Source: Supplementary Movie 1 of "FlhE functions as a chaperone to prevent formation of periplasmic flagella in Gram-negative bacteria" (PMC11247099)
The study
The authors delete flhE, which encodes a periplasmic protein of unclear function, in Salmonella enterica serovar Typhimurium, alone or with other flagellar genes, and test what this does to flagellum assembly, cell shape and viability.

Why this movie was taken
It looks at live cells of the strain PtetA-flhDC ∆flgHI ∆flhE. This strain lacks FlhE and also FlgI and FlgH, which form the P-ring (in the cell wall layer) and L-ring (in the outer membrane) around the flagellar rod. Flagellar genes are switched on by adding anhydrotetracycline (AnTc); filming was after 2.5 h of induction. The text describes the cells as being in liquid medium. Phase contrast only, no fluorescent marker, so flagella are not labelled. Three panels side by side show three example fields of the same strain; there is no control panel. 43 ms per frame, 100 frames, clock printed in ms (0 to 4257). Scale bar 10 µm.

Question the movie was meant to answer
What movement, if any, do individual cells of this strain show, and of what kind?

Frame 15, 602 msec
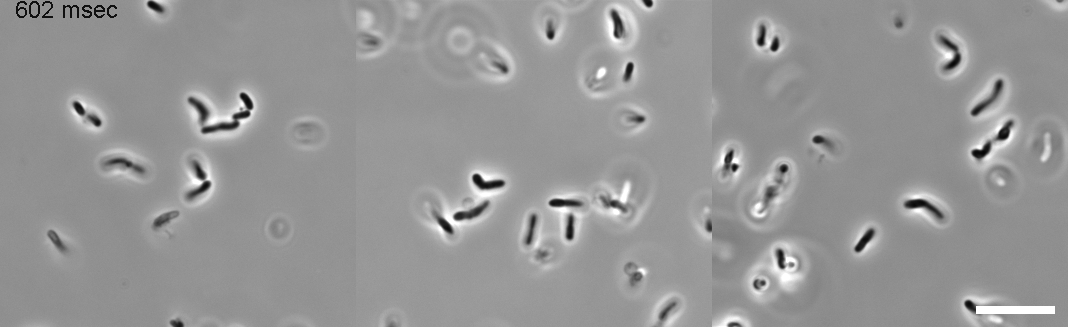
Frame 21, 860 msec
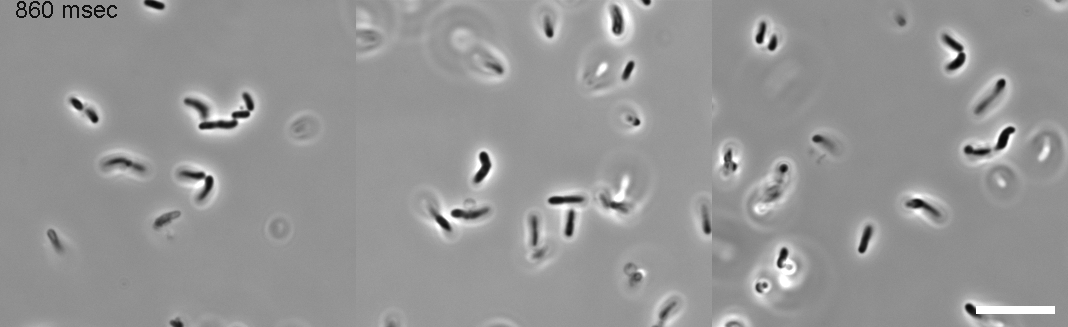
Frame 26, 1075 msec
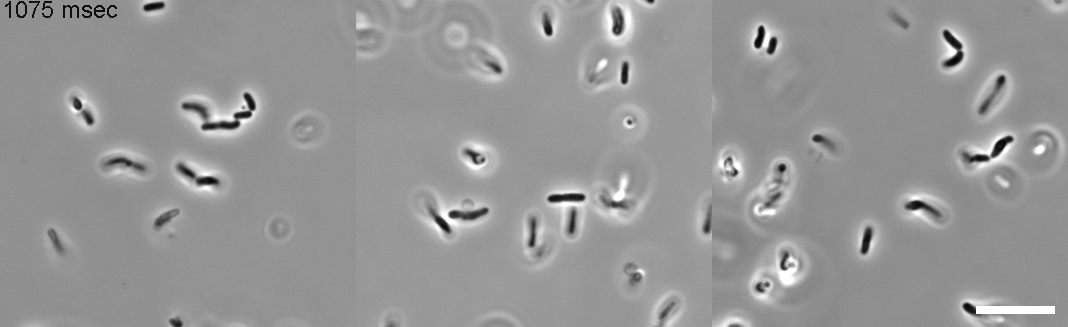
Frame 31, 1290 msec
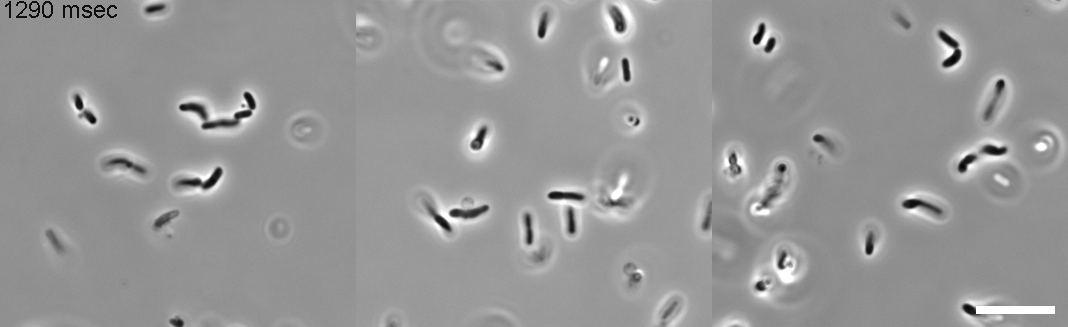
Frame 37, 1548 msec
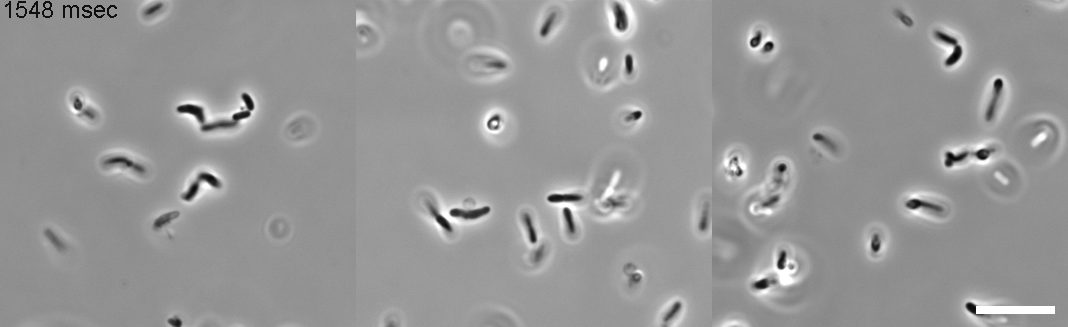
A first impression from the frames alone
The knob turns with the body shape, so this looks like a rigid roll whose balancing counter-rotation is not seen. Seen: an off-axis knob reappears beside the leading pole in the same pose once per roll (about 301, 1462, 2451, 3268 and 3956 ms), in step with the pair's corkscrew shape. Established: a free body at this scale has no net torque on it, so a steady rigid roll needs something exposed to the fluid to turn the other way; in spirochaetes the wave shape gyrates while the cell cylinder rolls oppositely. Inference: if the knob is fixed in the wall, shape and wall turn together, which points to an external counter-rotating part, surface contact or a slipping outer membrane rather than simple spirochaete-like gyration. If the knob is itself a bend imposed by a trapped filament, the shape could gyrate while the wall spins back unseen. This could discriminate internal from external flagella even without labels.

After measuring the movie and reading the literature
Linked bacteria roll together as one rigid body
One joined pair of mutant Salmonella swims while turning about its long axis like a rigid crooked screw, with a small knob at its front keeping its place relative to the bends for almost five turns; what turns the other way to balance it is not visible, and an ordinary external flagellum could do it.

What cannot be tested comes first: nothing in this movie marks the wall, the outer membrane or the flagella, so it cannot show what drives the roll or what balances it. Everything below concerns one pair; the two other featured movers have no knob and were only viewed.

The observation holds. The knob returns to the same pose near frames 8, 35, 58, 77 and 93 (5 of 5), appears on the opposite side half a turn later, and goes out of focus between. Leading half and rear cell, matched separately, both made about 4.9 turns with lock of 0.90 to 0.95, above the shifted controls. A signal from the leading tip alone, without templates, kept its phase against the rear cell at -56 to -62 degrees in all five turns; a 5% rate mismatch fits clearly worse. One gap remains: a tip turning at exactly the opposite rate would give the same sideways signal. That would be a coincidence, but these measurements do not exclude it.

The pair rolled at 0.86 to 1.46 Hz and advanced 2.9 to 3.9 um per turn. Speed tended to rise with roll rate, but not in every turn. Two resting neighbours stayed put.

The interpretation is partly supported. A body with no net torque on it needs something turning the other way; that is textbook. The weak step is from knob to wall. If the knob is wall-fixed, perhaps a minicell such as flhE mutants form (Fig. 2c), wall and shape turn together. If it is the hooked end of the cell, it is part of the shape and tells us nothing about the wall. The movie therefore does not discriminate internal from external flagella.

The paper offers an ordinary candidate. Besides periplasmic filaments (Fig. 4c; Fig. S8) it shows long external filaments in this mutant (Fig. 3d; Fig. 4a,b; Fig. S7a). One such filament, unseen here, would roll the body as in wild-type Salmonella or crooked Helicobacter. I put that at about 60%, by inference. Wheel-like surface rolling fits poorly, since sideways drift is small; internal drive remains possible.

The authors report whole-body rotation and compare it to Leptospira, without a rotation measurement in the parts I read. Leptospira's defining feature, ends and cylinder turning oppositely at different rates, is not seen: the visible parts of this pair share one rate. What is left as new is that measurement, a caution about the comparison and no new mechanism. A wall label with a live filament label on rolling cells would settle it.

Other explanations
1. Trapped internal filaments turn the shape while the wall rolls differently, unseen: about 22%. For: Figs 4c and S8 show filaments in the periplasm; Leptospira ends gyrate opposite to its cylinder. Against: if the knob is wall-fixed, any wall rate other than 1.0 (or exactly -1) of the shape rate is excluded to about 5%. Not excluded: the knob may be the hooked end of the cell and so part of the shape. An exact -1 ratio is not excluded by measurement, only unlikely.
2. Internal filaments turn wall and shape together while the outer membrane slips: about 6%. Nothing marks the membrane.
3. Surface contact takes the torque: about 9%. For: curved track, nearby resting cells. Against: sideways drift 0.34 um/s, where wheel-like rolling would give roughly 4 um/s (my estimate from a check and an assumed 0.6 um radius). Pivoting or adhesive contact is not ruled out; chamber height was not measured.
4. The two cells steadily counter-rotate against each other: no sign; lag stays within about 10 degrees, subject to the same sense ambiguity for an exact -1 ratio.
5. Artefact (drift, splice, rocking, Brownian turning): under 3%.

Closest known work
Nearest: PMC11247099 (opened; source paper): same movie, reports whole-body rotation and likens it to Leptospira. Left as new: the measured knob-shape lock, roll rates and advance per turn of this one pair.
PMC7225975 (opened): body and external flagella torques sum to zero; Leptospira ends gyrate opposite to cylinder. Same argument, other organism.
PMC8837006 (opened): Leptospira cylinder about 100 Hz, end gyration about 50 Hz; surface beads move along the body. Here all visible parts share about 1 Hz.
PMC6126814 (opened): Salmonella body turns opposite to its bundle, distance per turn measured; normal flagella.
PMC10058440 (opened): crooked Helicobacter bodies rotate as they swim with external flagella; the closest mechanical parallel.
PMC10866024 (opened): textbook counter-rotation.

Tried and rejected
SVD phase of centre-line offsets: spoilt by missing columns in early defocused frames; replaced by template matching (17, 24) and a template-free tip signal (30). Claim that speed rises in proportion to roll rate with fixed 3.3 um advance: withdrawn after per-turn measurement gave 2.9-3.9 um (30). Repeating the test on the left and middle cells: no knob (31). Steady slip between the cells, wheel-like rolling, drift, repeated frames: not supported (1, 17, 30). Absolute handedness: not claimed, focus sign and image mirroring unknown. Wall versus shape roll: cannot be separated in this movie.

